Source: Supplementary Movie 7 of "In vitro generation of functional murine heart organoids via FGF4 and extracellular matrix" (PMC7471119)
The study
The authors culture embryoid bodies made from mouse embryonic stem cells on a laminin-entactin gel with FGF4, and compare the resulting organoids with embryonic mouse hearts in structure, gene expression and electrical activity.

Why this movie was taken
It is part of the electrophysiology and drug-response tests. One organoid at day 17 of culture is stained with the voltage-sensitive dye di-4-ANEPPS, with blebbistatin added to suppress motion, and filmed with a high-speed camera (optical mapping). Two recordings are joined: seconds 1-10 of the movie are before, and seconds 11-20 after, E4031, a blocker of the IKr potassium current (1 µM according to the text). Grey is the organoid image; the coloured overlay displays the optical mapping signal, but its colour scale is not given. Methods state 500 frames per second and 20 µm per pixel at acquisition; whether the movie plays in real time is not stated. No clock or scale bar is mentioned.

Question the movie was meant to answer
What is the spatial and temporal pattern of electrical activity in the organoid, and does it differ after E4031?

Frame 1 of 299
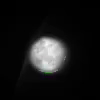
This heart organoid is a compact ball of mouse stem-cell-derived tissue in which cardiomyocytes, if coupled as in embryonic heart, act as one electrical sheet. In such tissue, pacemaker-like cells drift to threshold, sodium and calcium channels open, and current passing through gap junctions brings neighbouring cells to threshold, so an action potential spreads as a wave. Potassium currents then repolarize the membrane and make it excitable again. Di-4-ANEPPS sits in the plasma membrane and reports these voltage changes, while blebbistatin blocks myosin so the cells can fire with little contraction.

The experiment asks where activity starts, how it spreads, and what depends on IKr, the ERG-channel current that E4031 blocks. IKr contributes strongly to repolarization in embryonic mouse heart, much less in adult ventricle, so slower repolarization or altered rhythm would suggest an embryonic-like phenotype.

This frame precedes the drug. Nearly all of the organoid lacks mapped signal, so most of the tissue is probably between action potentials; the grey patchiness is dye and tissue brightness, not voltage. Signal appears only in a small strip at one margin, which could be a site beginning to fire, or edge noise. One frame cannot separate these or show where beats originate.

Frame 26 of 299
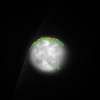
The organoid fires as one coupled tissue and then recovers. The beat began as a small focus in one marginal sector (frame 3), covered nearly the whole ball by frame 5, and was gone by about frame 9 except along the opposite margin. Such broad recruitment suggests that gap junctions link most of the cardiomyocytes. The rapid loss fits repolarization by potassium currents, followed by a longer quiet period with almost no signal.

The sector with the focus led, and signal lingered last on the far side, so the wave probably crossed from one pole to the other in one or two frames. The strip in the first frame lay beside this focus but may not belong to the beat: similar strips flicker along the far margin during the quiet period without any wave following (frames 15, 21, 25), as slight movement of a bright edge would produce.

Now the far margin is mapped again, with a faint patch in the sector that led before. That patch is probably the onset of a second beat, which hints at spontaneous rhythm before the drug.

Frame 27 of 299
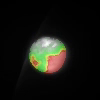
The organoid is now firing its second beat, and the faint patch seen a frame ago was most likely its start. The tissue around that patch has become a broad, strongly mapped sector, with a graded signal that fades toward the opposite pole. If the strongest class marks the most depolarized membrane, cells in this sector reached threshold first, and gap-junction current is now bringing their neighbours up. The beat starts in the sector that held the focus of the first beat, suggesting a preferred pacemaker region.

A smaller strong patch at another margin, separated by weaker tissue, could be a second early site or the wave surfacing from deeper or hidden tissue. The sector's sharp, angular border could mark slowed conduction, but the display's unknown thresholds and smoothing could also produce it.

The far-margin rim signal vanished as this beat rose, so it was probably not the beat's origin; slight movement or edge noise is more likely.

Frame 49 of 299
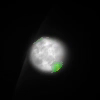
The organoid has completed its second beat, rested, and is now starting a third from about the same place. Signal left the leading sector first and persisted briefly at the opposite pole, including a patch inside the tissue, as expected if the cells activated last also repolarized last. This strengthens the case for a pole-to-pole wave. Nearly all the tissue then stayed without signal until the present focal patch appeared, within the sector that led the second beat.

The return to one site after a similar interval (early activity near frames 26 and 49) points to a dominant pacemaker region. Its cells probably drift to threshold through inward pacemaker currents and calcium cycling, while their coupled neighbours wait to be driven. Re-entry is less likely, since no wave visibly circulates during the pause, though deep tissue is hidden.

Rim signal came and went at opposite poles during that pause without spreading inward, which fits slight residual motion better than local firing.

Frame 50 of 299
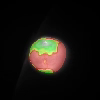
The third beat has now left its pacemaker region and recruited most of the organoid within a single frame. Only a small focus was active one frame ago; now the tissue around it and across the middle of the ball is strongly mapped, while the sector on the far side is still weak, with its centre nearly unmapped. If the mapped strength follows depolarization, those distant cells are still rising to threshold, which strengthens the pole-to-pole reading.

This jump fits regenerative firing: each cell's inward sodium and calcium currents probably supply gap-junction current that fires the next, so a slow local build-up becomes a fast tissue-wide upstroke. The front's scalloped edge may reflect uneven coupling or patches of non-muscle cells, though display smoothing could produce it too.

A weak strip on the margin near the origin does not fit a simple distance-dependent delay; poor edge signal or locally slow conduction could explain it. Conduction velocity cannot be calculated without confirmed playback timing.

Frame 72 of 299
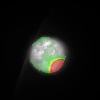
The organoid has finished its third beat, rested, and is now firing a fourth. Signal had left nearly all the tissue within four frames, lasting only at the pole opposite the origin, which again fits the last cells to activate being the last to repolarize.

After the quiet pause, the new beat appears as a strongly mapped sector at the margin, on the side that led earlier beats, bordered by curved bands of decreasing signal. That pattern fits a wave spreading outward from a focus at or just beyond the visible edge. Weak signal already reaches through the middle, while patches on both flanks remain unmapped, so early depolarization may be uneven, although these low values lie near the display threshold.

Beats now begin near frames 26, 49 and 72, a nearly constant spacing that points to one dominant pacemaker setting the pre-drug rhythm. The far rim was mapped before this beat without spreading inward, so it probably did not trigger it.

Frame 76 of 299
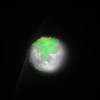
The organoid has completed its fourth action potential and is now repolarizing in the order it fired. One frame after the beat began in the marginal sector, nearly all the tissue was strongly mapped except for an island just inside the opposite margin. That island was probably the last to activate, with the wave closing around it rather than crossing as a straight front. The origin sector then weakened first, and the decline spread across the ball, so only the far side still carries mostly weak signal.

Recruitment took about one frame, whereas recovery has taken about three. This contrast fits a fast inward-current upstroke followed by slower repolarization as calcium current declines and potassium currents, possibly including IKr, take over. This sequence is the baseline against which any prolongation by E4031 can be judged.

A strip at the margin near the origin was strong at frame 75, while adjacent tissue recovered, and one frame later the strong strip lies on the far margin instead. A flip from one rim to the other fits slight movement of the ball better than late firing.

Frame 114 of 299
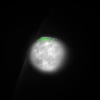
The organoid has fired a fifth beat in the same direction and is now nearly quiet, late in its diastolic pause. The beat rose at frame 94 as a strong crescent in the usual marginal sector, while weak signal already reached across the middle. By frame 95, strong signal filled all but the far pole, and at 96 nearly the whole ball was mapped. Recovery again began on the origin side. The abrupt, scalloped border again suggests a regenerative front, perhaps slowed by uneven coupling, though display thresholds may sharpen it.

This onset falls 22 frames after the fourth, so one pacemaker region probably still sets the rhythm. Signal had left the body of the tissue by frame 101, and frame 108 was quiet.

Now the far rim is mapped, as it was before earlier beats. If it were pacemaking, waves should spread inward from there, yet they start opposite. Such strips have appeared at every stage of the rest period and on either pole, but not on both at once, so small shifts of the ball that are not locked to the beat explain them better than local firing or slow relaxation. The interval still belongs to the pre-drug recording.

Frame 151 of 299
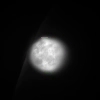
The organoid fired a sixth and then a seventh beat under baseline conditions, and it is now resting at the end of the pre-drug recording. The sixth began as a focus in the usual marginal sector at frame 116 and was nearly everywhere by 118. The seventh was already strong over the origin side at 139, filled most of the ball at 140, and had left the origin side by 141. In both, signal persisted longest in the far half (frames 119-120, 141-142), which again fits cells activated last repolarizing last.

Beats have therefore begun about every 22-23 frames seven times running, from one sector and in one direction. Such regularity fits a single dominant pacemaker region driving well-coupled followers, since rival pacemakers or frequent conduction block would vary the interval or the path.

At any one site the mapped signal lasts only about two to five frames, leaving most of each cycle quiet. That long rest means repolarization is complete well before the next beat, so the tissue has ample time to regain excitability. The present quiet, about 11 frames after the last peak, is an ordinary diastolic pause.

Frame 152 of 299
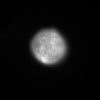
The organoid has not changed physiologically here; the movie has cut to the E4031 recording, and the tissue is electrically quiet at its first frame. The whole ball has shifted and its surface pattern differs, so it was probably moved or turned while the drug was added.

E4031 is known to block ERG channels, so any IKr these cells carry should now be reduced. In adult mouse sinoatrial cells the drug lengthens the action potential and leaves the diastolic membrane 5-7 mV less negative (PMC8124469). If these cells depend on IKr in the same way, their action potentials could last longer, and their pacemaking could change in either direction. A tissue without signal cannot show either yet. The bright marginal patch is dye and tissue brightness, not mapped voltage.

Because the organoid may have turned, a different apparent origin would not by itself mean that the pacemaker moved. Beat spacing and duration are safer comparisons, if both recordings play at one speed.

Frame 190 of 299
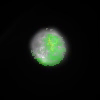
The organoid has fired twice under E4031 and is now recovering from the second beat, whose signal lingers in the half that activated last. After about 20 quiet frames a focus appeared on the dimly stained flank (frame 172), and strong signal reached the opposite half within about three frames. The tissue was almost quiet at 181. The same flank then fired at 183-184, and the opposite half peaked at 188. One wave crossing from flank to far side explains each episode better than two halves firing independently.

These beats began about 11 frames apart, half the baseline interval, so the tissue is firing faster. The second wave also crossed more slowly than the first, and more slowly than the one or two frames seen before the drug. In a beating cluster of human stem-cell-derived heart cells, E4031 made the diastolic membrane less negative and sped up firing (PMC3396384). The same could be happening here: pacemaker cells would sit nearer threshold, while sodium channels, and perhaps some calcium channels, would be partly inactivated and carry the wave less well. An afterdepolarization triggering the second beat is another possibility.

The near-complete rest between beats argues against continuous re-entry in the visible tissue. Strong rim signal at frames 176-177 vanished one frame later and is probably partly movement.

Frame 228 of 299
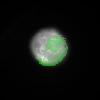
The organoid has fired its third and fourth waves under E4031 and is now recovering from the fourth, with weak signal left in the far half. Each wave started on the dimly stained flank (frames 197 and 215), moved across as a band, and made the opposite half strong only at 205 and 224-225. The body of the tissue was almost quiet before each start (194-195 and 209-212), so these are whole beats that cross the ball slowly, not failed or partial ones.

The delay from flank to far half has grown to seven or eight frames, from about four in the previous beat and about one at baseline. Meanwhile the interval between starts has lengthened to 14 and then 18 frames, so the early fast rhythm is easing. Slow conduction caused simply by fast firing should improve as the pause lengthens. It worsens here, which points instead to falling excitability or coupling, for example because less IKr leaves cells partly depolarized with fewer sodium channels available. A deepening drug effect is a guess, because the time since E4031 was added is not known.

Rests between waves and restarts at one flank fit a repeating focus better than a continuously circulating wave, although a path through hidden tissue is possible. Strong signal hugging the bright pole at frames 196 and 199-200 is probably movement in part.

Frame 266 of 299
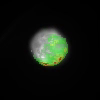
The organoid has fired its fifth and sixth waves under E4031 in a regular pattern, and the far half is now recovering from the sixth. Each began on the dimly stained flank (about frames 234 and 253), advanced as a curved band through the middle, and made the opposite half strong eight to nine frames later (243-244 and 263). Successive beats are about 19 frames apart, still somewhat faster than the baseline 22-23. Nearly all the tissue is recruited, but in sequence, whereas before the drug it fired almost together.

The band bends around a patch within the far half that stays unmapped until late (frames 257-259), as a front does when excitability or coupling is uneven. Where the curve is tight, current from few active cells must charge many resting ones, which can slow a weak wave further.

Recovery is now slower as well. The far half stayed mapped for about 9 and then 14 frames, against roughly four to six at baseline, as expected if less IKr delays repolarization. Staggered firing within that half may account for part of this. The tissue was nearly quiet around frames 229-232, but at 251 weak signal remained at the rim, so the shared rest is shrinking. Movement still colours the margins.

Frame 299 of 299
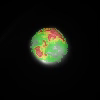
The organoid fired a seventh wave under E4031 and is now in an eighth, and the two overlap. The seventh began on the dimly stained flank at about frame 274, before the previous signal had cleared, and made the opposite half strong at 282-286. That half then stayed mapped, mostly weakly, and was still so when the flank fired again at 295-296. The two strong sites now, one toward the pole and one on the flank, match those at 277 and are probably arms of one curved front.

The interval is now about 21 frames, close to the baseline 22-23, so the early speeding has nearly gone while conduction remains slow. What has changed most is recovery: before the drug each region had signal for only two to six frames per beat, yet here most of the far half is mapped from about 282 to the end. That fits slower repolarization after loss of IKr, with cells still partly depolarized when the next beat arrives. Such cells would have fewer available sodium channels, which could also explain the slow wave.

With no complete rest left, one part of the tissue is mapped while another fires, a condition in which re-entry could occur, but each visible wave still starts at the same flank. Slow drift of the fluorescence baseline could also leave lasting weak signal, so action potential length is not measured here.

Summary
This organoid works as an electrically coupled heart-like tissue: pacemaker-like cells probably reach threshold, gap-junction current recruits their neighbours, and potassium currents repolarize them. Before the drug it fired seven beats, beginning near frames 3, 26, 49, 72, 94, 116 and 138, one every 22-23 frames (about 1.5 movie seconds). Each started in one marginal sector, recruited nearly all the tissue within one or two frames, and ended last at the opposite pole. Signal at any site lasted about two to six frames, followed by long rest. Flickering strips on the rims were probably slight movement, not firing.

The movie cuts to the E4031 recording at about 10 s (frame 152), with the organoid shifted. After about 20 quiet frames, eight waves began near frames 172, 183, 197, 215, 234, 253, 274 and 295. All started on the dimly stained flank and those followed to completion crossed to the opposite half. The intervals lengthened from 11 frames, half the baseline, to about 21. Crossing slowed, the delay from flank to far half growing from one or two frames to eight or nine. The far half also recovered more slowly, until waves overlapped and complete rest was lost (frames 285-299).

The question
The movie largely answers it. Before E4031 the tissue fires almost at once, from one sector, at a steady rhythm. Afterward it still fires in an ordered direction, but faster at first, then with slow sequential activation and lasting signal. The authors describe this as tachyarrhythmia; the speeding is clear in the first intervals and small by the end. The change favours a role for IKr in repolarization and in keeping the resting membrane negative, as in mouse sinoatrial cells (PMC8124469) and human stem-cell-derived heart clusters (PMC3396384), without proving it. Real conduction velocity and action potential duration need voltage traces, confirmed playback speed, display scaling and a vehicle control. One organoid cannot show generality.

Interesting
First, one sector led all seven baseline beats, and one flank led every wave after the drug. I am sure of both patterns, but not whether they are the same place, because the organoid may have turned. A fixed landmark during drug addition, HCN4 staining and local ablation would test whether the pacemaker moved.

Second, conduction after E4031 slowed while the interval between beats lengthened. Slowing caused by fast firing alone should ease with longer pauses, so falling excitability from partial depolarization, or weaker coupling, seems likelier. I am fairly sure of the trend, unsure of its cause. Intracellular recording of the resting potential, pacing at fixed rates and washout would separate these.

Third, fronts had scalloped borders before the drug and curved around late patches after it. Uneven coupling, non-muscle cells or uneven IKr could slow the wave there, or display thresholds could create the borders. Confidence is low to moderate. Unthresholded activation maps compared with connexin, troponin and ERG staining in the same organoid would help, with ratiometric recording to remove movement and baseline drift.

